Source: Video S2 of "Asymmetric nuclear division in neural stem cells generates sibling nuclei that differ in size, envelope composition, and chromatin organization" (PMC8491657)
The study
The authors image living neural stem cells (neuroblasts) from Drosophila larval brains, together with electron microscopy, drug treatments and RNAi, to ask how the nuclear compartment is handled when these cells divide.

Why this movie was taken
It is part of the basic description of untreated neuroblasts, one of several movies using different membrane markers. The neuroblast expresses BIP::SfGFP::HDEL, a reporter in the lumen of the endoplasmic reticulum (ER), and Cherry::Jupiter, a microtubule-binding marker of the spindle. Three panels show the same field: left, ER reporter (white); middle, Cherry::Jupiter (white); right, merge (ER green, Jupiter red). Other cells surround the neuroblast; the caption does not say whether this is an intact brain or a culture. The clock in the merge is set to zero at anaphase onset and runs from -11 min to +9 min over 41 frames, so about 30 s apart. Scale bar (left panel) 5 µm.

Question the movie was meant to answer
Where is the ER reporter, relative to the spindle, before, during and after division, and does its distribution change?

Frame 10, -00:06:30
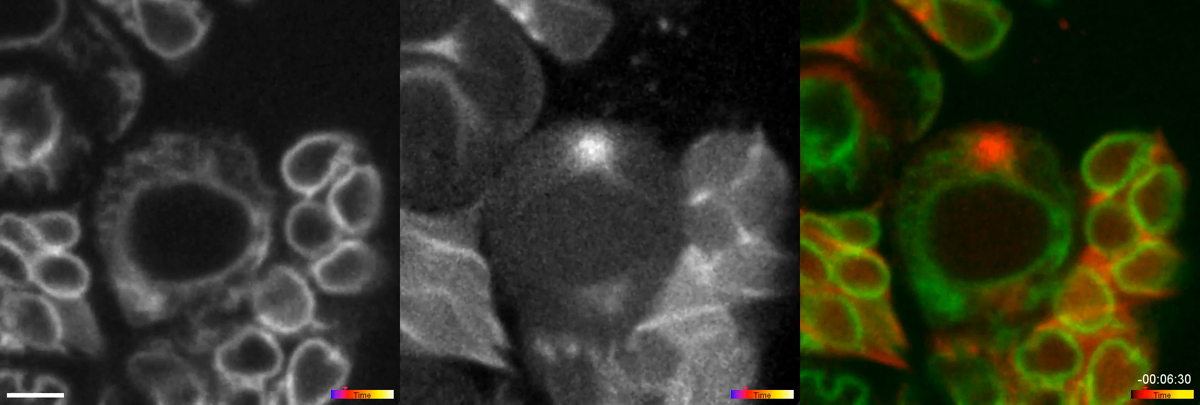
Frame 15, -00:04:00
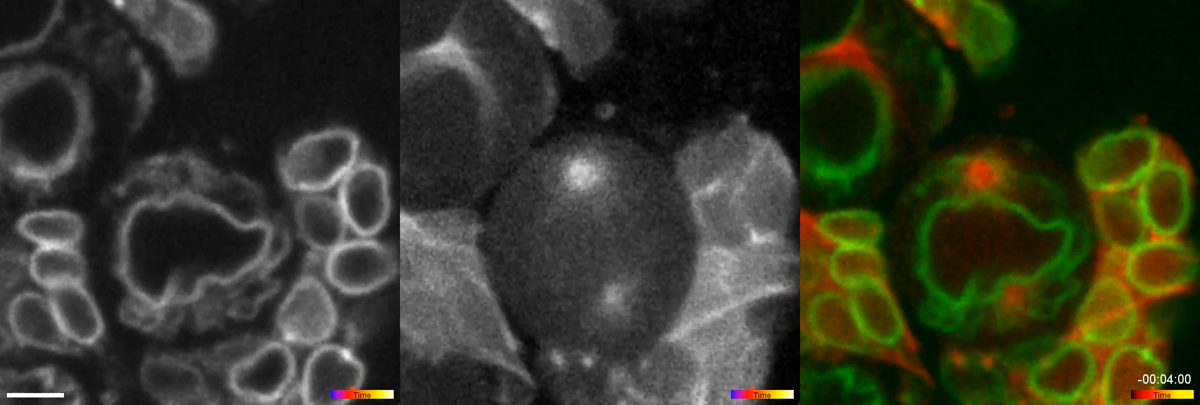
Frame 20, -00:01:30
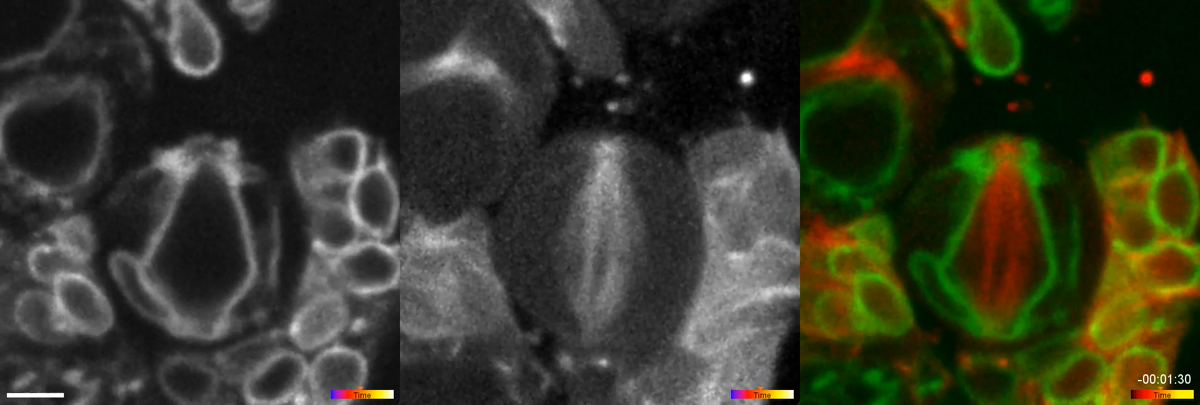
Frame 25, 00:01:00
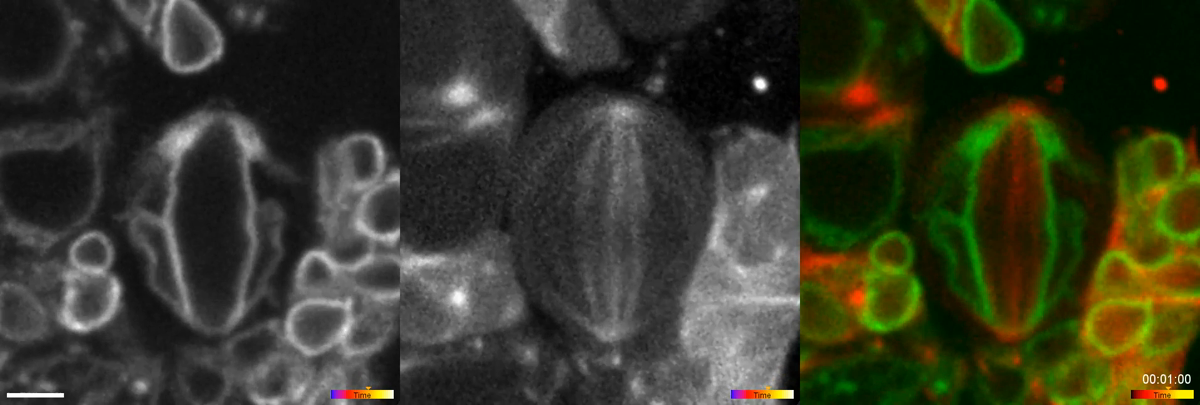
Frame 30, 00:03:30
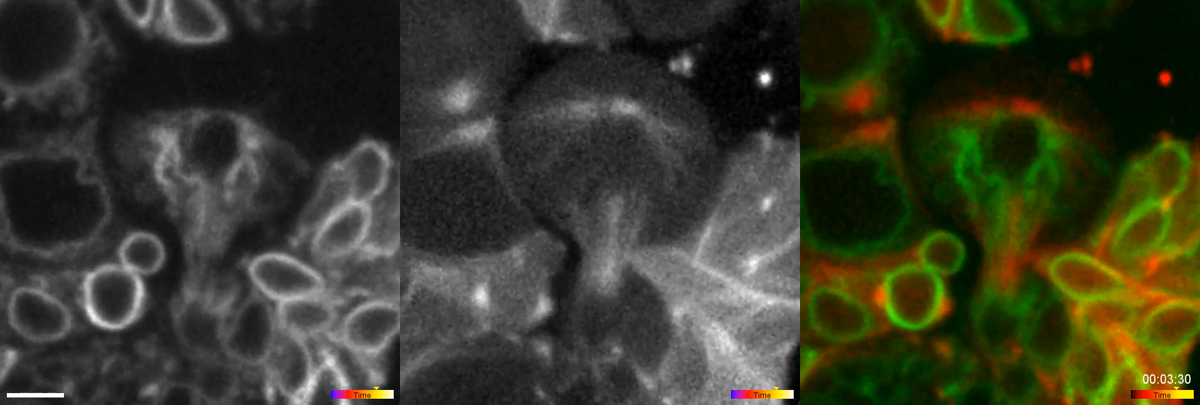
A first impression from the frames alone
One membrane boundary is carried from the nucleus into a spindle envelope without dispersing. Seen: the nuclear ER rim buckles, becomes a diamond around the spindle, then a long parallel-sided sleeve, and no lateral break appears between the displayed frames. Established: many animal cells disperse the envelope or clear ER from the spindle. Inference: the neuroblast uses a semi-closed division in which permeability is lost but the lateral boundary is kept, perhaps to keep spindle factors or chromosomes together.

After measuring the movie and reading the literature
Nuclear membrane stays wrapped around dividing spindle
In the one fly neural stem cell filmed here, the membrane around the nucleus does not scatter during division but crumples, becomes a diamond and then a sleeve around the spindle, which is the main published result of the paper the movie comes from.

In the one neural stem cell filmed here, the membrane around the nucleus is not scattered at division. It buckles about four minutes before anaphase, tightens into a diamond around the spindle and is drawn into a long sleeve. Movie statistics show no splicing, bleaching or saturation that could fake this.

The main exception comes first. In frames 17 and 18 a stretch of the left wall becomes dim and two to three times wider, then largely recovers at frame 19. It is the weakest place in the ring. It is not open to background, and may be a tilted fold, but one plane cannot say. From metaphase the weak points lie at the poles, and extra membrane layers flank the main line.

Elsewhere the claim of no lateral break holds. I flooded the dark interior and asked how bright a barrier must be crossed to escape. With the poles masked, the weakest side point keeps 58-81% of typical rim brightness in all 14 frames from 14 to 27. Artificial gaps of 0.2-0.3 um usually lowered the barrier, though margins were thin in frames 17 and 27. Smaller holes would be invisible.

The shape repeats in the two other envelope-marker movies opened, CD8 and lamin, one cell each. In the soluble-marker movies a nuclear protein spreads out and a ribosomal protein enters. A boundary that stays while its barrier is lost is semi-closed mitosis, so the interpretation is supported. This ER marker alone could not show it: the wall might be ER. The paper's inner-membrane protein, lamin, nucleoporins and EM decide it, and lamin depletion makes the layers fan out. EM also shows holes, so the wall is continuous only at light resolution. The suggested purpose, retaining spindle factors or chromosomes, is untested here; the paper shows that mitochondria are excluded.

None of this is new. It is the headline of the source paper, in its abstract and first Results paragraph, and Fig. 1B appears to show this cell. The nearest earlier paper described a diamond-shaped ER envelope in the same cell type. Work on S2 cells reviewed the Drosophila spindle envelope while finding discontinuous layers in those cells, and perispindle ER is known in embryos. What remains is one blurred spot in one cell, too little to pursue. The observation is real, the reading is right, and both are in print.

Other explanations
1. Recruited ER replaces a dispersed nuclear envelope (about 3%). For: lumen marker is not envelope-specific; extra layers from f17 and polar ER. Against: a rim in every 30-s frame; Klaroid and lamin persist. ER added outside a persistent envelope is likely and compatible.
2. Large lateral gaps hidden by blur, plane or sampling (about 5% that this changes the reading). For: the f17-18 diffuse patch, thin margins at f17 and f27, single plane. Against: the other 12 of 14 frames; EM shows small holes, not wholesale loss; mitochondria excluded.
3. Fully closed mitosis (<1%). Against: NLS loss and RpS13 entry.
4. Editing or display artefact (<1%). Against: a check.

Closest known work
PMC8491657 (source; opened): same observation and same interpretation; nothing is left as new.
PMC4554919 (opened; Open Biol 2015): nearest earlier paper, same cell type; GFP-Sec61alpha ER forms a spindle envelope of 'typical diamond shape' at metaphase, with more ER at the apical pole. Differs: about ER partitioning, not lamina-supported persistence.
PMC6003134 (opened; BMC Biol 2018): calls Drosophila mitosis semi-closed and reviews the spindle envelope, including neuroblasts; in S2 cells the layers become discontinuous.
PMC4331435 (opened): perispindle ER in syncytial embryos.
PMC8129912 (passages opened): review, background.

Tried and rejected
Whole-ring leak test: from f25 the poles dominate, so it was replaced by the pole-masked version. Leak locations in a check are centroids (bug), not used. f10-12: rim merges into bright ER, test uninformative. CD8 frames 1 and 6: gaps separate poorly (110-113 against 100-106); frames 10-14 better. Lamin frame 18: seed in the wrong object, discarded; frame 16 ratio good, frames 19-20 weakest point 83% of median rim with small margins to 2-px gaps (69 against 62; 56 against 52). Main f28 covers only the upper compartment, not used. RpS13 frames 14-15: the fixed cytoplasm patch may leave the cell, ratios not used. Splicing, bleaching and saturation rejected.

